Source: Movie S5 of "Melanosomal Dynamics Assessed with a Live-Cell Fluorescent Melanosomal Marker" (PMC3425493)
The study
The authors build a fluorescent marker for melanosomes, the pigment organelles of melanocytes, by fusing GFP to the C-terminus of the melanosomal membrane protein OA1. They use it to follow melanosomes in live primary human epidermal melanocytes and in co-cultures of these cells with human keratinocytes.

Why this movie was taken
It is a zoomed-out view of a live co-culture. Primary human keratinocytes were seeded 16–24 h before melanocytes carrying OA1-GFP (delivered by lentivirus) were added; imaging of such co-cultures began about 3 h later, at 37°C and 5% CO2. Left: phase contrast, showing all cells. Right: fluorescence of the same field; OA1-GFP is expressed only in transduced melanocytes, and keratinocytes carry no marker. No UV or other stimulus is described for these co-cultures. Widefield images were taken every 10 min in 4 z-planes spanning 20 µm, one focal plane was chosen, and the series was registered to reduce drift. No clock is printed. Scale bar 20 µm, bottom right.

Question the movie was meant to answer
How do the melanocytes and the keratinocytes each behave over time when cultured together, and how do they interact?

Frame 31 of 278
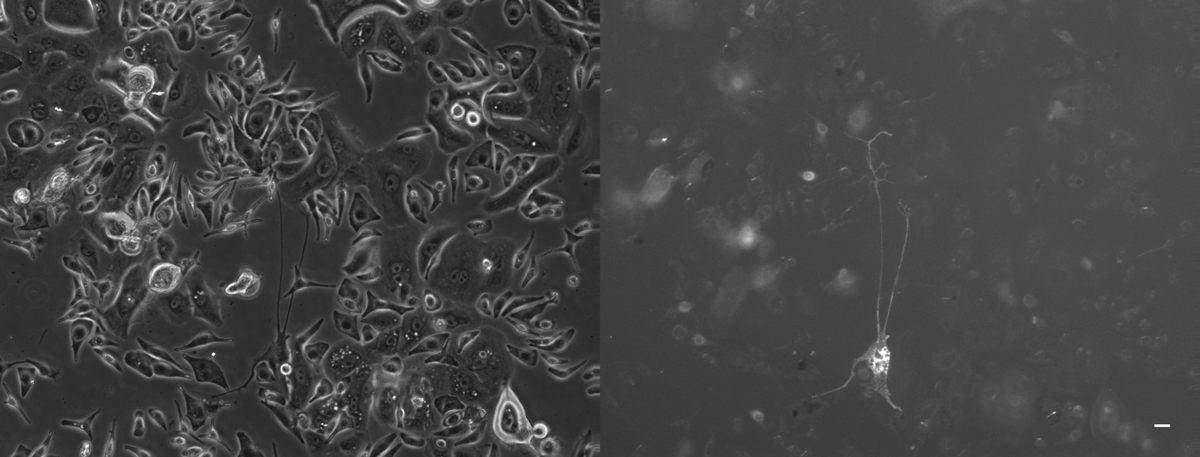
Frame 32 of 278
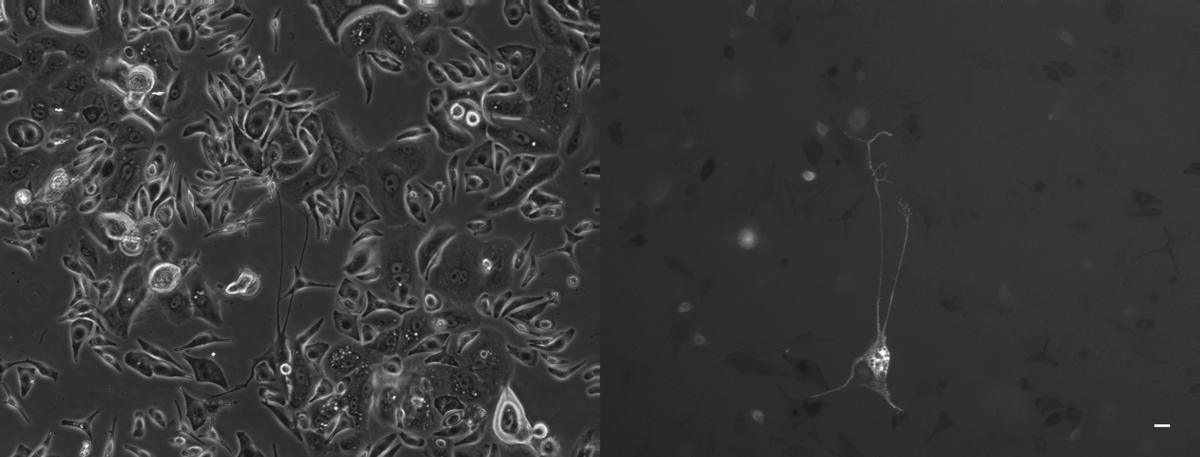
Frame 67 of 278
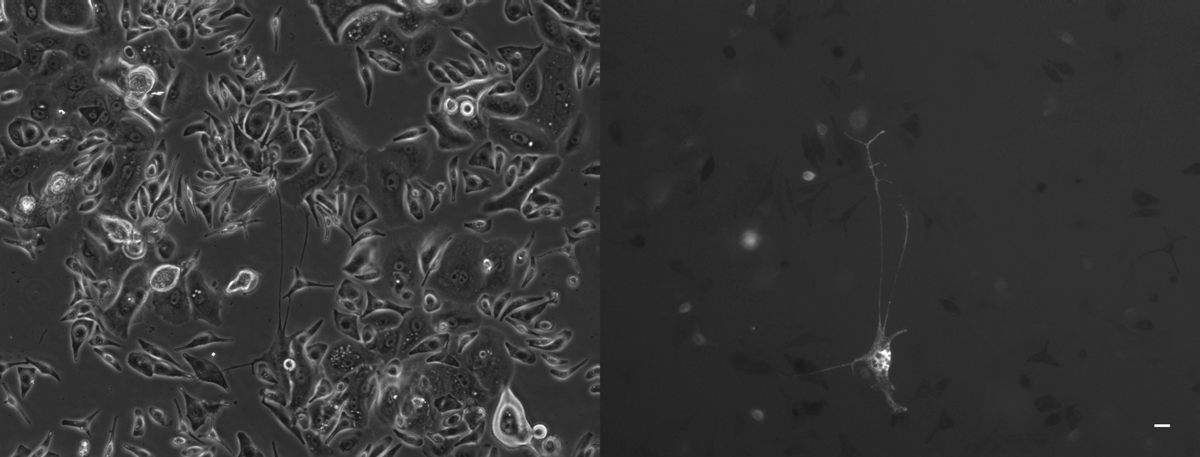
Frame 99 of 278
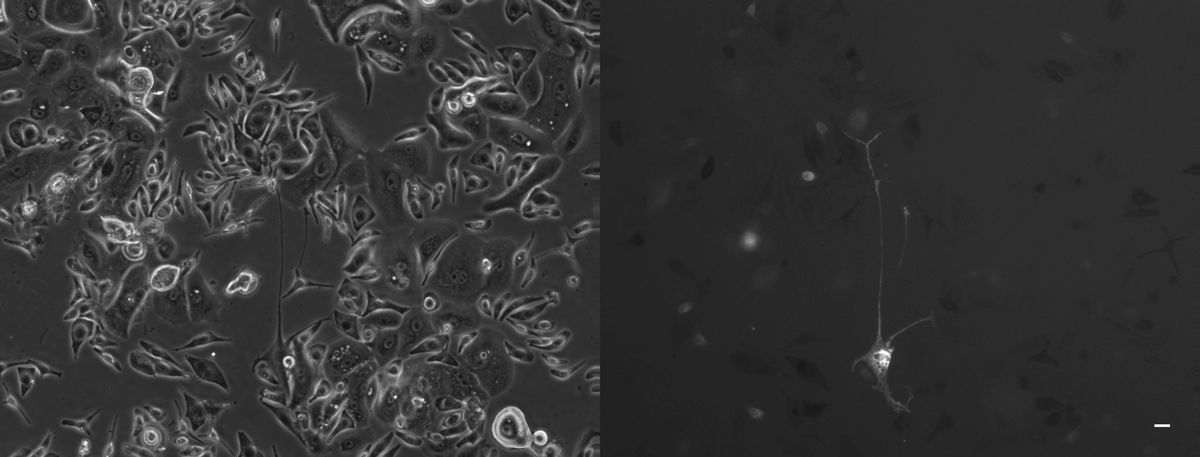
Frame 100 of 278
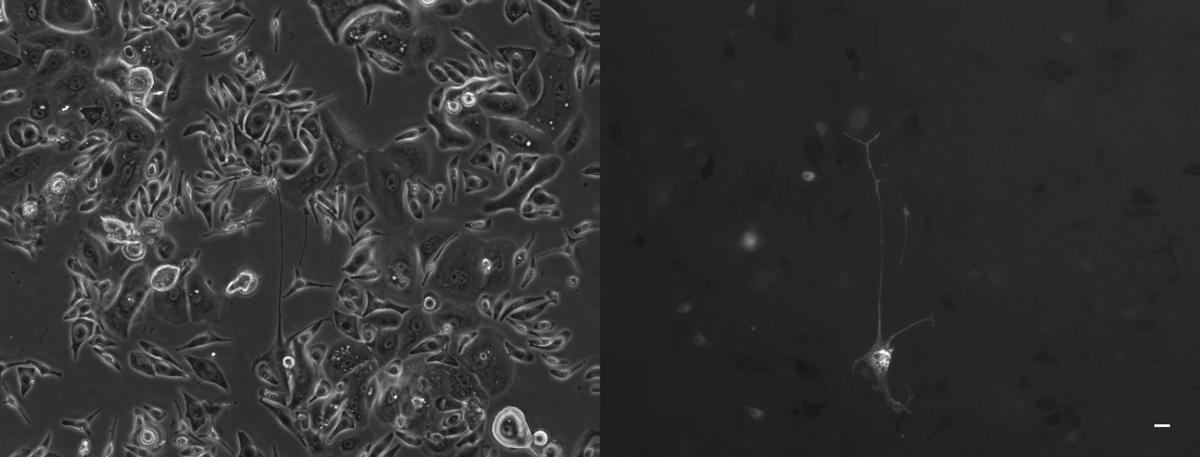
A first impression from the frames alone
A cell pinches into two lobes while a slender cell appears to run across it, then spreads as one cell. Seen: the cell rounds by about frame 40, is two-lobed at frame 48, one-sidedly indented at frame 56, then flattens as one broad cell whose nuclear area shows several nucleoli. At frames 40 and 48 thin dark arms of the slender cell project from both sides of the rounded body. Inference: cytokinesis failed, and the slender cell, perhaps an untransduced melanocyte, could have tethered or obstructed it. Intrinsic failure is equally possible.

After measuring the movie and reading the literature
Dividing skin cell fails to split in two
A cell in the skin co-culture rounds up, pinches halfway and spreads again as one cell with two nuclei; all three spread cells seen to round up in this field ended undivided, one of them with no slender cell seen along it, so the neighbour is probably not the cause, though this was not tested.

The cause of this event was not tested: there is no DNA marker, no second cell marker, no unilluminated control and only three cells to compare.

The observation holds. A broad, flat cell, probably a keratinocyte, has one nucleus with two nucleoli until about frame 28. It retracts, is round by frame 40, elongates at 47 and is two-lobed at 48-50. It keeps a single notch until about 62 and then flattens as one cell. Across the waist, the rims come from 15.5 to 8.5 px apart (about 21 to 11 µm) by frame 51. They stay close for about an hour and are 14 px apart by frame 63. Averaged later frames show two abutting nuclei in the one cell. This is best read as a furrow that forms, stalls and regresses, leaving a binucleate cell. Drift, splices and repeated frames do not explain it.

The slender cell is unlabelled, so its identity is unknown. It lies along the lower-right edge before, during and after. Whether it runs across the rounded body cannot be told. One measurement favours obstruction: nearly all ingression comes from the opposite side, about 7 px against about 1 px.

The first reader's interpretation has two parts. Failed cytokinesis is supported in this cell. Obstruction is not. All 3 of 3 spread cells found to round up in this field re-spread undivided, and 2 of 3 end with two readable nuclei. Cell 2, at (297,168), has no slender cell seen along it; Movie S4, a sharper crop of the same recording, shows its two nuclei. But it had no clear two-lobed stage, and its earlier nucleus is poorly resolved. Cell 3, at (502,105), stays round for about 5.7 h, blebs and re-spreads with unreadable nuclei; a narrow cell lies along it, so it is no clean control. The no-contact comparison thus rests on one cell. No completed division was found, though the search would miss divisions without clear rounding. A cause in the cells or the culture is more likely; differentiation and light stress cannot be separated.

The source passages read do not mention division; the Movie S5 legend calls keratinocytes mostly stationary. Figure 6 shows a rounded cell without comment. The outcome is known: cytokinesis failure is tied to keratinocyte differentiation (PMC7370216) and binucleate cells occur in epidermis (PMC3004957). Light can prolong mitosis (PMC10620154). What is left as new is one filmed example; the neighbour-tether idea stands at about 0.08.

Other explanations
1. The slender cell tethers or blocks the furrow. For: its soma sits at the lower notch and the furrow enters almost wholly from the opposite side; cell 3 also has a narrow neighbour. Against: it lay there before and after; cell 2 ends undivided without one (n=1); cell 3 notches on the side facing its narrow neighbour, the reverse of a blocked side. Probability as main cause 0.10.
2. Complete division then re-fusion. Against: waist never below 8.5 px (11 µm), no separate daughters seen. 0.04.
3. Transient rounding or slippage without segregation. Against: elongation, two lobes, then two nuclei from one. 0.03 here; open for cell 3 and not excluded for cell 2.
4. Second daughter hidden under neighbours. Against: two nuclei remain in one outline to frame 278. 0.01.
5. Light toxicity as the culture cause. For: fluorescence every 10 min in 4 z-planes; long rounding in cell 3. Against: dose unknown, no unilluminated control. Not separable from differentiation-linked failure.

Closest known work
Nearest opened: PMC7370216 (by keyword). It states that keratinocyte differentiation under cell-cycle stress involves cytokinesis failure and endoreplication; blocking cytokinesis in human keratinocytes gives binucleate, differentiating cells. Same: outcome and cell type. Differs: drug or gene inactivation. Left as new: only a filmed, unprompted furrow regression in a melanocyte co-culture (n=1).
PMC3004957 (opened by keyword): binucleate keratinocytes in human epidermis, ascribed to endomitosis. Same: outcome. Differs: fixed tissue or isolated cells, no filmed furrow in the passages read.
PMC11090133 (abstract only): in human hepatocytes, binucleation by late cytokinetic regression. Differs: cell type, lost midbody anchorage.
PMC4891019 (abstract only) and PMC4910772 (abstract; keyword read gave no match): fibres or nanotubes linked to cytokinesis failure or binucleate cells. Nearest analogue of obstruction; not a neighbouring cell.
PMC10620154 (opened by keyword): imaging light prolongs mitosis; no cytokinesis failure in the passages read.
No paper in the search results reported a melanocyte blocking keratinocyte cytokinesis; full texts beyond these were not read.

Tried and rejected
Drift, duplicated frames and splices rejected. GFP in the slender cell: none above background, so its identity is unknown. Body segmentation failed because it merged the slender cell; replaced by the waist line scan. Division search by brightness and by ring filter: both lists included cells 1 and 2, and the ring filter also cell 3; neither showed a successful division to compare with. Cell 3 as a no-contact control: rejected on rechecking, because a narrow cell lies along it. A success rate with and without contact cannot be estimated. Two first scripts failed on an import.

